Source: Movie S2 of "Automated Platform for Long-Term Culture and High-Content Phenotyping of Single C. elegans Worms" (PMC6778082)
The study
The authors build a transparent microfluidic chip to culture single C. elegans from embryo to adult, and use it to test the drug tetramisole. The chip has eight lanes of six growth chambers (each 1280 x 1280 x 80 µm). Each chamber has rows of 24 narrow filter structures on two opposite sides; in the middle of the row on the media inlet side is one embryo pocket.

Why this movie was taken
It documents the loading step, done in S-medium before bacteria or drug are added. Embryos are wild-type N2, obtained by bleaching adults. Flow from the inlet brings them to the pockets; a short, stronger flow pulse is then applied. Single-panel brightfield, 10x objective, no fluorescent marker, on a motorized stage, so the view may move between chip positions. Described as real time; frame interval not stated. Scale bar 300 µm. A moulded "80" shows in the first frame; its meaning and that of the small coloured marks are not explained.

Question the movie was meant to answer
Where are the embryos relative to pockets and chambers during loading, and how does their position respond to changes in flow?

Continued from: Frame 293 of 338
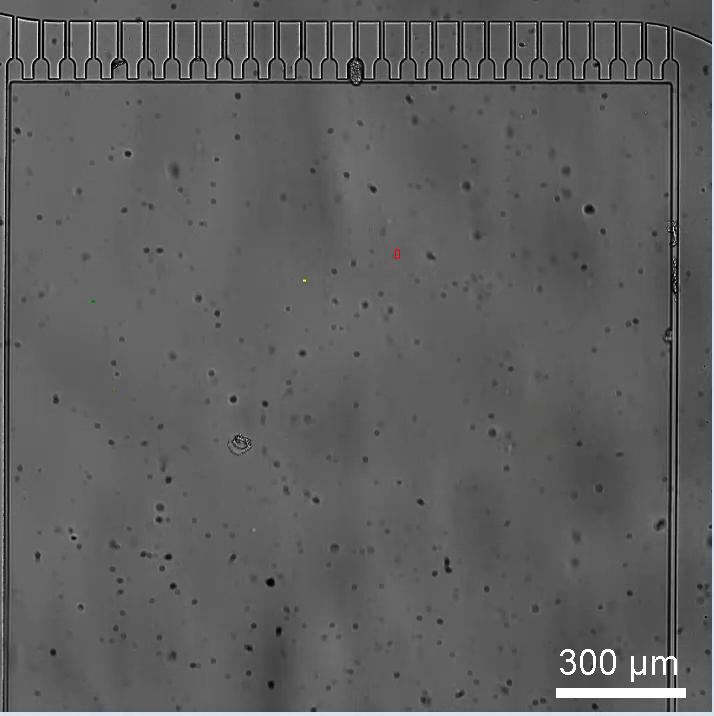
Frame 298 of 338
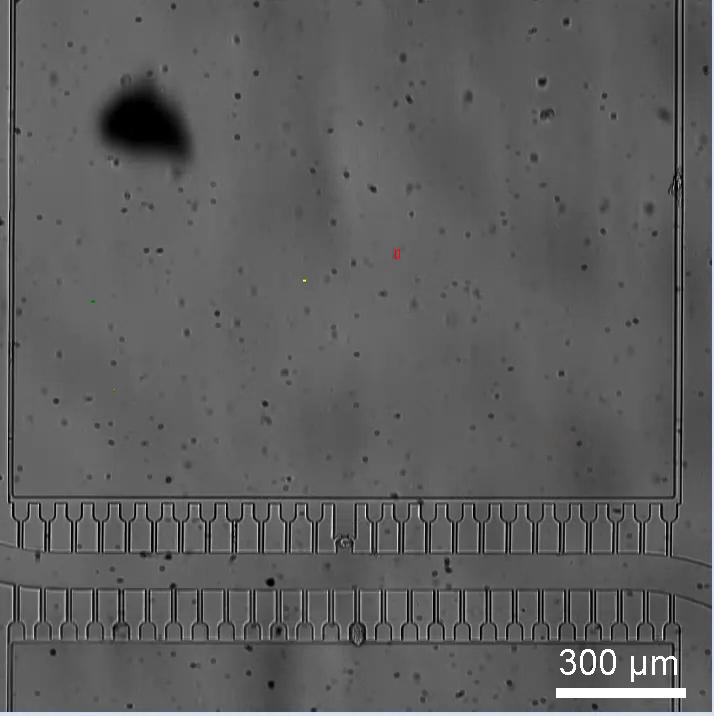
The fourth pocket is still occupied after the pulse, while the embryo from the neighbouring third chamber remains lodged at its outlet filters. As the stage travels between these chambers, both bodies keep their places relative to the chip. Three successive views now show the pocket body resting at the mouth without advancing or backing out, which strengthens the case for failed release and gives no sign that strong flow is still acting on it.

Its identity is not yet secure. The lodged embryo is elongated and densely granular, but the pocket body stays roughly round, about 30 µm across, with a rimmed outline. That is the usual width of an embryo, so one standing end-on would look like this; a compact bleaching remnant blocking the pocket could also be this size. If it is a remnant, this is a loading error, not an embryo resisting the pulse. No embryo is evident in the visible part of the fourth chamber.

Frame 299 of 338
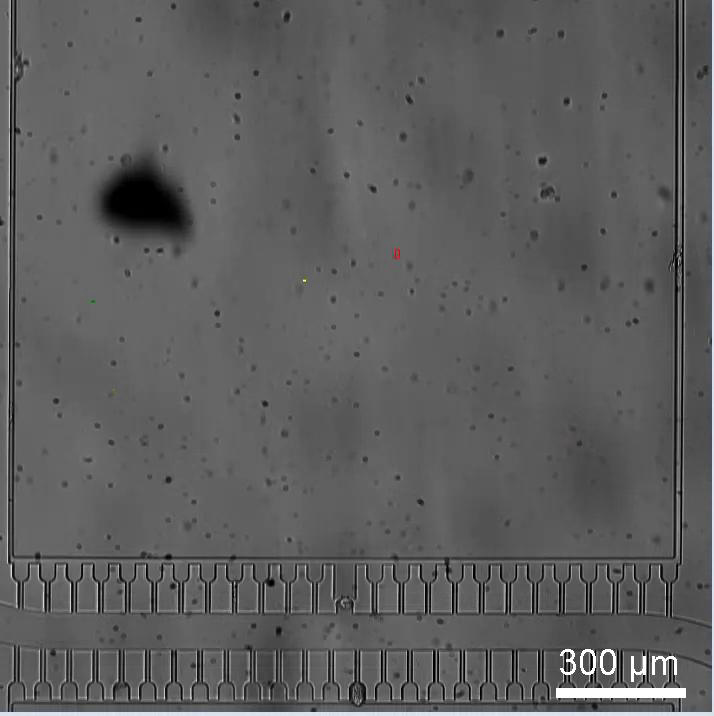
Both retained bodies hold their places, so the pulse appears to be over, or too weak here to move anything further. As the stage carries the view deeper into the fourth chamber, the rounded body shifts with its pocket, and the third chamber's embryo shifts with its outlet gap. Neither advances or backs out. Because one is held at an inlet and the other at an outlet, their shared stillness is what weak flow would give, but firm wedging would look the same.

The newly exposed part of the fourth chamber shows no evident embryo, which fits failed release, although its outlet filters are still out of view. A ragged clump about 30 µm across lies inside, but it lacks a smooth eggshell outline and is probably debris. It and the opaque body appear to travel farther than the filters, but the clump on the chamber wall does too, so this is stage-motion distortion, not drift in the medium.

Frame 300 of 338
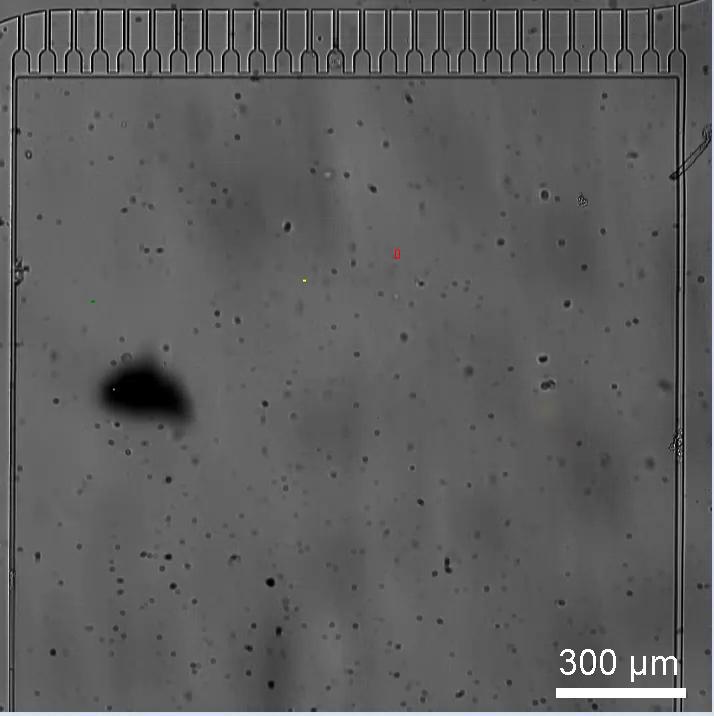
The fourth chamber received no visible embryo from the pulse. The stage has travelled on to its outlet filters, and together with the previous view this covers the whole chamber. Unlike the third chamber, no dense oval embryo sits in an outlet gap. The only rounded body there is the small, translucent debris seen before the pulse.

This makes replacement less likely: had the original embryo been released and another taken its pocket, the first should have ended up here, unless the opaque body hides it. More probably, the same rounded body has blocked the inlet throughout, as either a retained embryo or a bleaching remnant. If it is a remnant, this chamber would start the culture without a worm.

The ragged clump and wall debris keep their places relative to the chamber, giving no sign of flow. A thin, tube-like scrap crosses the side wall, so it is probably a surface fibre, not a larva.

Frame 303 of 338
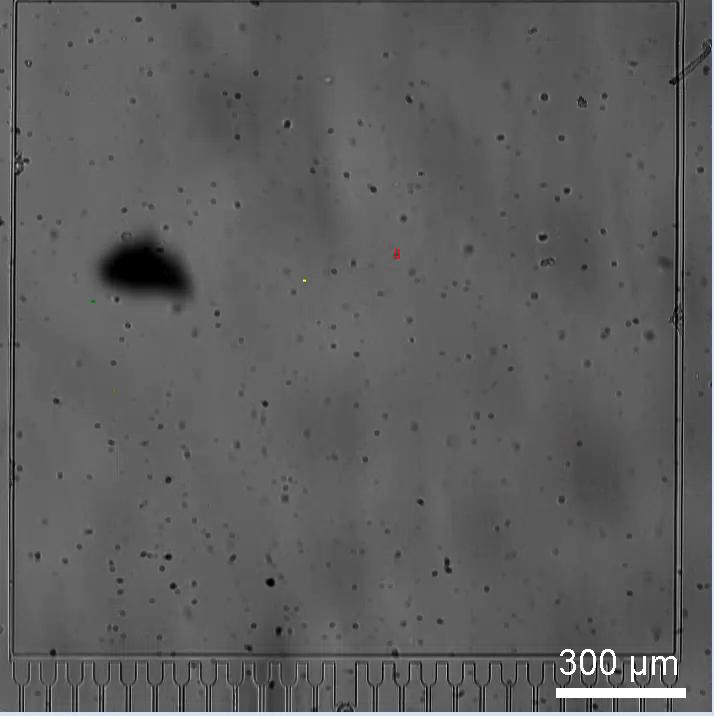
The fourth chamber still holds no evident embryo, and its inlet still appears blocked. The stage briefly travels on until the edge of the fifth chamber's inlet filters appears, then turns back toward the fourth pocket. Nearly the whole interior now fits in one view, without a dense, smooth-shelled oval anywhere in it. The opaque body could still hide one.

At the pocket, the upper edge of a rounded body shows beyond the gap in the filter row, on the channel side, where the retained body was before. Too little is visible to tell an embryo from a bleaching remnant, or to judge a small shift.

The ragged clump, wall debris and opaque body move with the chamber to within the stage-motion distortion, so nothing suggests renewed strong flow. The return is probably a second look at this exception, since a chamber without an embryo would yield no worm to phenotype.

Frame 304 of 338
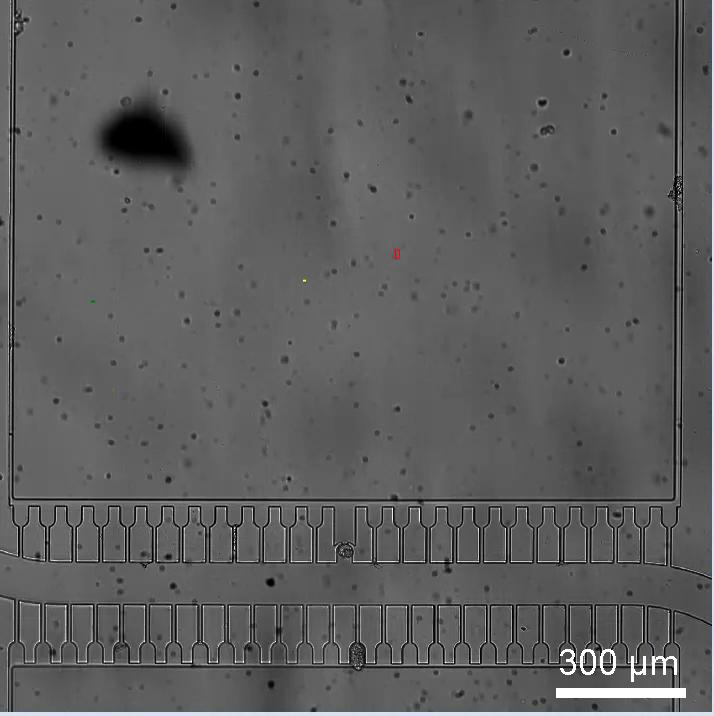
The fourth chamber's inlet is still blocked: the returning stage brings the whole pocket back into view, with the rounded body nestled against the channel-side face of the lips. It and the filters travel together by about 295 µm, so it has neither advanced nor backed out, and the passage beyond the lips is empty. The third chamber's embryo likewise keeps its place in its outlet gap, so there is still no sign that strong flow is acting.

With both bodies in one view, the lodged embryo is about 50 by 27 µm and densely granular, whereas the pocket body is roughly 30 by 27 µm, about the width of an embryo. Its interior is mottled, which leans toward an embryo standing nearly end-on, but a bleaching remnant remains possible. Either way, the close fit of its broad side against the lips could explain why the pulse failed here. No embryo is evident in the visible part of the chamber.

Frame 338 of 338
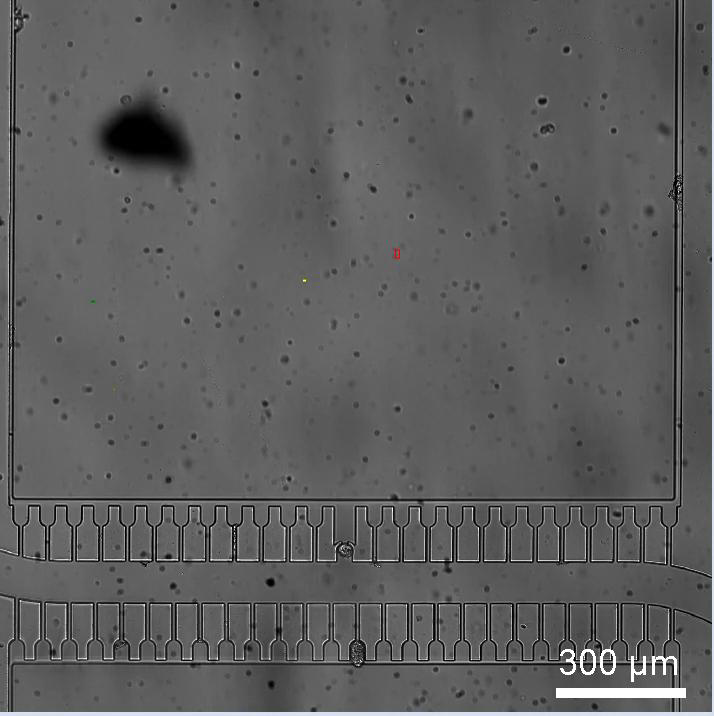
The lane ends with the fourth pocket still blocked and the third chamber's embryo still lodged at its outlet, but the pocket body is not inert. With the stage at rest, its rounded outline, roughly 29 by 26 µm, stays against the lips while its bright internal bands rearrange almost completely. The lodged embryo and the debris beside the pocket hardly change, so this is not stage settling or focus. The body is therefore probably a living embryo seen nearly end-on, twitching or rolling inside its shell. In other work, frame-to-frame change in brightfield is used to measure such movement, which starts about 430 minutes after fertilization (PMC9448323). Rocking of a dead body in weak flow is possible but less likely, since the outline keeps its place.

The lodged embryo's stillness need not mean damage: it may be younger, or pausing.

No second release attempt is evident. Overall, gentle flow probably seated the embryos, and the stronger pulse probably pushed five of six through their lips, although only the sixth pocket was seen to empty. Those embryos appear to have stopped at the outlet filters. Their survival is untested here; hatching would show it.

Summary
Flow does most of the work in this system: embryos cannot crawl, so medium drawn through each pocket probably carries one embryo against the narrow lips. A plugged pocket probably diverts later embryos onward through the winding channel, as in other serpentine traps (PMC4661846). By frames 20–148, six pockets in succession each held one body; their capture was not seen. They stayed seated until the pulse. From about frame 208 the sixth chamber's walls bowed apart, by about 6 µm in total at frames 217–220, showing raised pressure. Its embryo advanced about 8 µm into the lips over frames 207–212, was gone from the pocket by frame 213, and an embryo-sized body was at the outlet filters by frame 222. The walls had relaxed by about frame 231. The fifth, third, second and first pockets were later found empty, each with a dense body newly lodged at its chamber's outlet (frames 235–293). The rounded body in the fourth pocket did not pass (frames 250–338), and its interior kept changing, so it is probably a living embryo. Sizes here use the 1280 µm chamber width; the printed bar would make them about 20% larger. Frame times are not given, so speeds cannot be calculated.

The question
Largely answered. Before the pulse, embryos sit on the channel side of the pocket lips, one per pocket, and no embryo is evident in the chambers (frames 20–207). Afterwards, five of six are probably at the outlet filters, not free in the chambers (frames 222–338). The clearest response is the sixth pocket emptying between frames 212 and 213 while its chamber was swelling, which ties release to pressure. A faint smear about 1 mm into the chamber, in frame 213 only, is probably the embryo in flight. The fourth pocket is the exception (frames 250–338). Initial trapping is not shown, and the other four releases happened out of view.

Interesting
1. The fourth body, about 29 by 26 µm, resists release, and its contents rearrange over frames 306–338 while its outline stays put. It is probably a twitching embryo standing nearly end-on, so that its whole side, not a tip, meets the lips. In the paper's Movie S3, apparently the same lane at a later time, a similar round body marked by the authors sits at this chamber's outlet, which suggests that it was eventually pushed through. Many pockets would show whether pose predicts release, and hatching would confirm life.

2. The sixth embryo, about 27 µm wide, passes a gap of roughly 10–15 µm, so shell, lips or both must deform. In other work, even short bleaching weakens the chitin layer that gives the shell its strength (PMC7196560), so bleached embryos could be both easier to squeeze and easier to damage. No damage is evident: granular material behind the sixth embryo was there before the pulse, and the third embryo is close to 50 by 28 µm both before and after. A faster camera at the lips, and a dye excluded by the intact permeability barrier, would test this.

3. Some embryos change inside their shells while others do not: the sixth slightly before release, the fourth strongly at the end, the third hardly at all at its outlet. This may reflect different ages in the bleached batch, since twitching starts only late in development (PMC9448323), or pausing. Confidence is low from such short, small images. Recording each embryo for some minutes and timing its hatching would tell, and matters if ages are assumed equal in a drug test.

